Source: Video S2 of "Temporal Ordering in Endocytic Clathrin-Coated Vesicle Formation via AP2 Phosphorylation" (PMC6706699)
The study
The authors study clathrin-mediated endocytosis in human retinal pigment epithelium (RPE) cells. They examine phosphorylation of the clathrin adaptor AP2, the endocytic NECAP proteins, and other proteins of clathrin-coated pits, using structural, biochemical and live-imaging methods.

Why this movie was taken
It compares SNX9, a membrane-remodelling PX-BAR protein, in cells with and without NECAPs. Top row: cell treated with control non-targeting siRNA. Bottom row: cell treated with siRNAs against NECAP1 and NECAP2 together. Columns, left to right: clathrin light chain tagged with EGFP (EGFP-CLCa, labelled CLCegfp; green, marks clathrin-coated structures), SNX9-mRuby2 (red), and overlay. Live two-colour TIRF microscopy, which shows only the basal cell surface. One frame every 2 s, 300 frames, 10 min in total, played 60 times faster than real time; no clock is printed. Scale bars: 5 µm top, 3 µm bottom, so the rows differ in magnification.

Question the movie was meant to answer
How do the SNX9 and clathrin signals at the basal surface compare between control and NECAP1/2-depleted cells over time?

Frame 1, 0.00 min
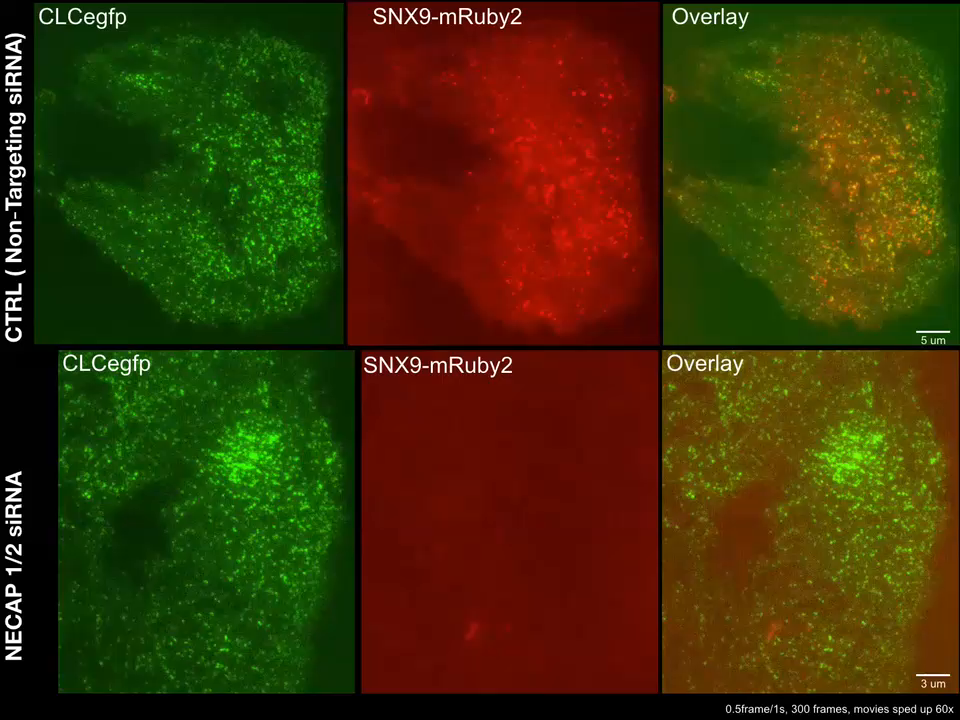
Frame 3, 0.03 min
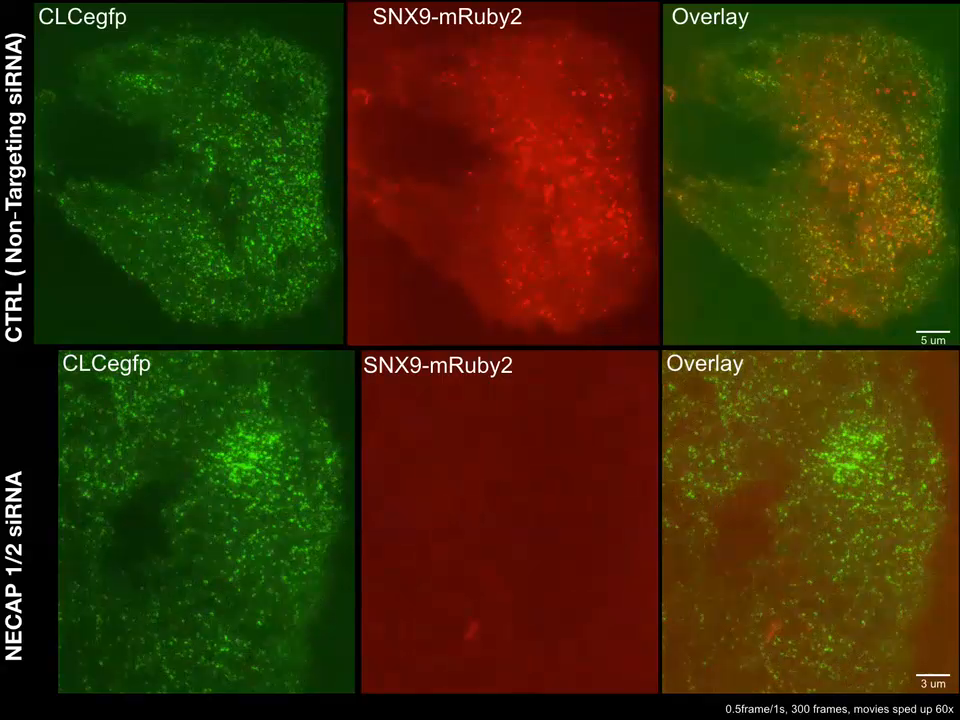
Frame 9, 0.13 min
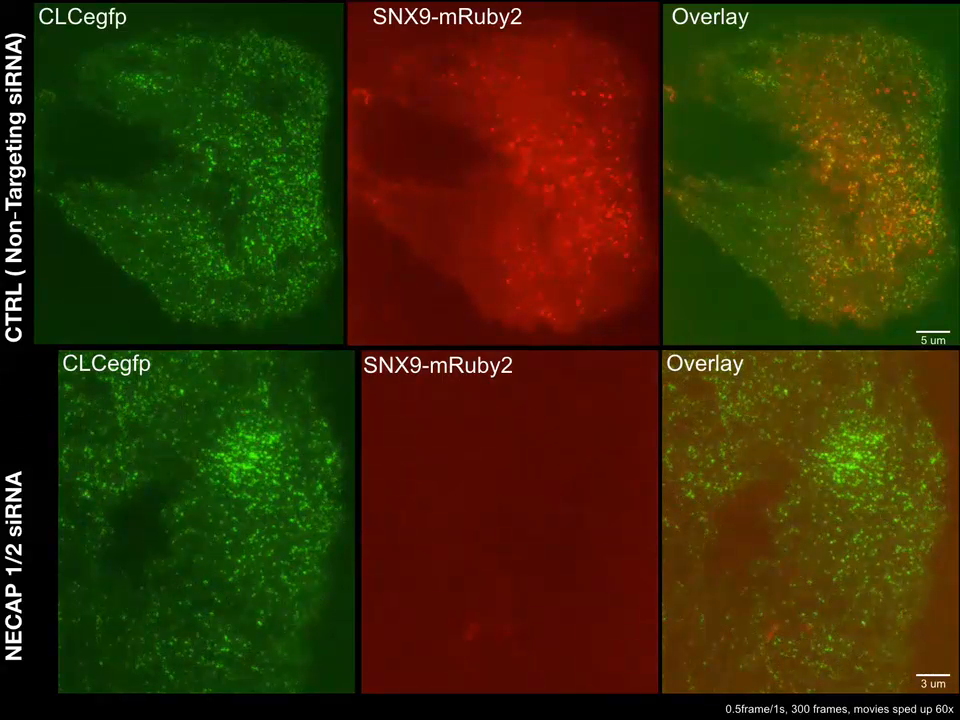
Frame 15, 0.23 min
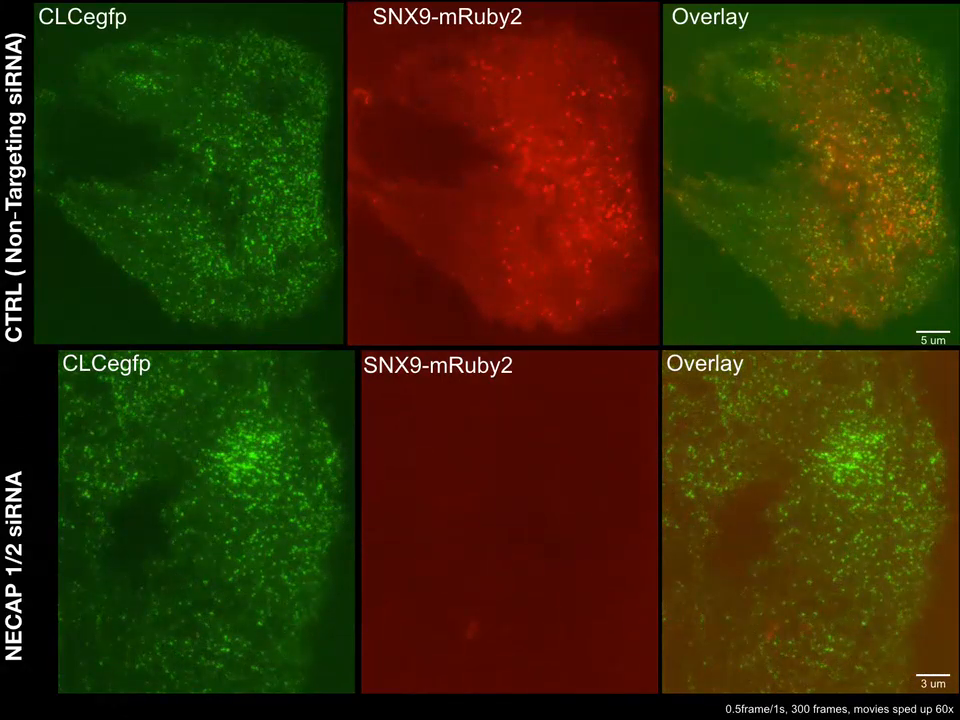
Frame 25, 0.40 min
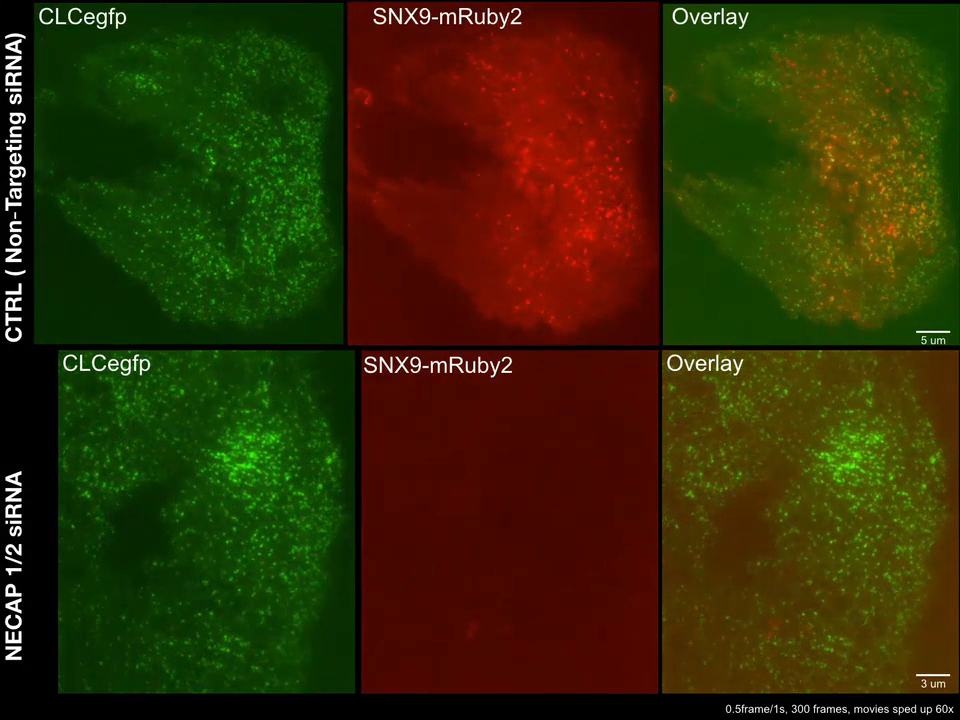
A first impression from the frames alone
SNX9 puncta occupy a hole in the clathrin array and reappear there. Frames: the early row of bright SNX9 puncta lies over a dark, coat-poor area in the EGFP-CLCa panel, so the overlay shows SNX9 almost alone. SNX9-dominated puncta are again seen in this area around 1.7-1.9, 4.3 and about 8.9-9.1 min. Notes describe the initial row but not its placement in a lasting clathrin hole or its recurrence. Established: SNX9 can bind membrane and stimulate N-WASP/actin apart from clathrin. Inference: the hole may mark an actin, adhesion or clathrin-independent uptake site that excludes coats while recruiting SNX9.

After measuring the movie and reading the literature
Stationary SNX9 spots sit in a clathrin-free patch
In one control cell, three bright spots of the membrane-bending protein SNX9 lie without clathrin under them and two of them barely move for minutes in a patch poor in clathrin, but the movie cannot say whether they are membrane sites, vesicles near the surface, or clumps of tagged protein.

Two parts of the finding fail. The spots do not leave and return as a group, and the clathrin hole is not generally rich in SNX9. What remains is narrower: in one control cell, three of 43 time-averaged SNX9 sites are bright, nearly immobile and long-lived with no detectable clathrin, and two of the three lie in the hole. The tests that would say what they are, with actin, adhesion, endosome or cargo markers or photobleaching, cannot be run on this movie.

SNX9 bends membrane late in the life of a coated pit, and most SNX9 detections outside the patch, about 82%, coincide with clathrin. The row near the upper right margin does not. The panels register to the pixel, local shift is at most 0.2 px, and clathrin contrast under the main spots is near zero. The patch stays coat-poor for all ten minutes while its red haze shows that cytoplasm is still in the TIRF field.

The reported returns are mostly still-frame sampling. Spot A is present in 99% of frames. B stays on for three minutes and then flickers in place, C flickers more, and a fourth spot vanishes after about 25 s. Compression steps every 30 s blur faint changes.

The patch looked about seven times richer in clathrin-free SNX9 than three other large voids. But 120 of its 169 detections are A, B and C. Without them, and at matched haze, it has 0.26 per unit area and time against 0.20 elsewhere; some other gaps score higher, and the brightest such spot, D, sits among dense coats. Because 70% of cell pixels lack clathrin by the same test, the placement may be chance.

Identity is open. After correction for the whole-cell loss of red, A is flat, as a bleaching inert clump would be, while B and C dim and rebrighten and D grows about threefold. That suggests exchange, but small vertical movements of a vesicle would look the same. In a NECAP1-mRuby2 cell, 1 of 15 persistent red spots lacked clathrin, and none of the strongest; this is weak evidence against a tag artefact.

The paper does not show these spots: Figures 7B and S7C average SNX9 at clathrin-positive pits. Nearest known are SNX9 in RPE-1 filopodia (PMC7147113) and ten-minute, clathrin-independent SNX9 clusters in T cells (PMC8786313). SNX9 apart from clathrin is therefore known; only stationary basal spots in a resting RPE cell would be new. The next step is the raw two-colour data from the other control cells, detecting SNX9 first.

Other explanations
1. Endosomes or vesicles held near the basal surface, about 0.3. For: clathrin-free, brightness flickers. Against: centroid s.d. only 0.15-0.3 px over minutes. 
2. Clumps of tagged protein or red autofluorescent lysosomes, about 0.3. For: brightest spots in the cell, static, A bleaches with the cell. Against: B and C rebrighten, D grows; strong ones absent from one NECAP1-mRuby2 cell, a different fusion, so weak evidence. 
3. Weak clathrin lost to display scaling and compression, about 0.05: green at A reaches about 8 in short episodes. 
4. Misregistration, about 0.01. 
5. Keyframe compression explains step-like edges of faint spots, not the spots. 
6. Patch lifted slightly out of the TIRF field: could explain part of the dim green; red haze there remains.

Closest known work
Nearest: PMC7147113 (opened by passages): endogenous SNX9 in filopodia of RPE-1 and HeLa cells; TIRF of SNX9 at filopodium tips in Xenopus cells. Same: SNX9 in actin structures rather than coated pits, RPE-1 cells. Differs: protrusions, not fixed basal spots in a coat-poor patch. 
PMC8786313 (opened by passages): SNX9 in CD28 clusters independent of the clathrin machinery, retained for 10 min while exchanging between clusters. Same: long-lived SNX9 clusters in TIRF. Differs: T cells, receptor-triggered. 
PMC5674896 (opened by passages): SNX9 at CCPs shortly before they disappear; SNX9 at heads of actin comets in OCRL-knockout cells. Differs: comets, knockout. 
PMC4728355 (opened by passages): fly Sh3px1 puncta and cortex with Wasp/Scar. 
PMC5481832 and PMC7480105 (opened): SNX9 in coated-pit endocytosis; passages returned held nothing on clathrin-free sites. 
Left as new: only the stationary, minutes-long, clathrin-poor basal spots in a resting RPE cell, 3 sites in 1 cell.

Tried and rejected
Misregistration and drift (rejected). Group re-recruitment (rejected). Hole enrichment: an ellipse drawn round the spots gave 84% clathrin-negative against 18% elsewhere but was circular; green-only voids gave 0.93 against 0.11-0.14 in three large voids, but removing A, B, C and matching haze leaves 0.26 against 0.20, so enrichment is dropped. Two scripts failed on memory and array size and were corrected. Cannot be run here: F-actin, adhesion, endosome or cargo markers, photobleaching, more SNX9 cells.

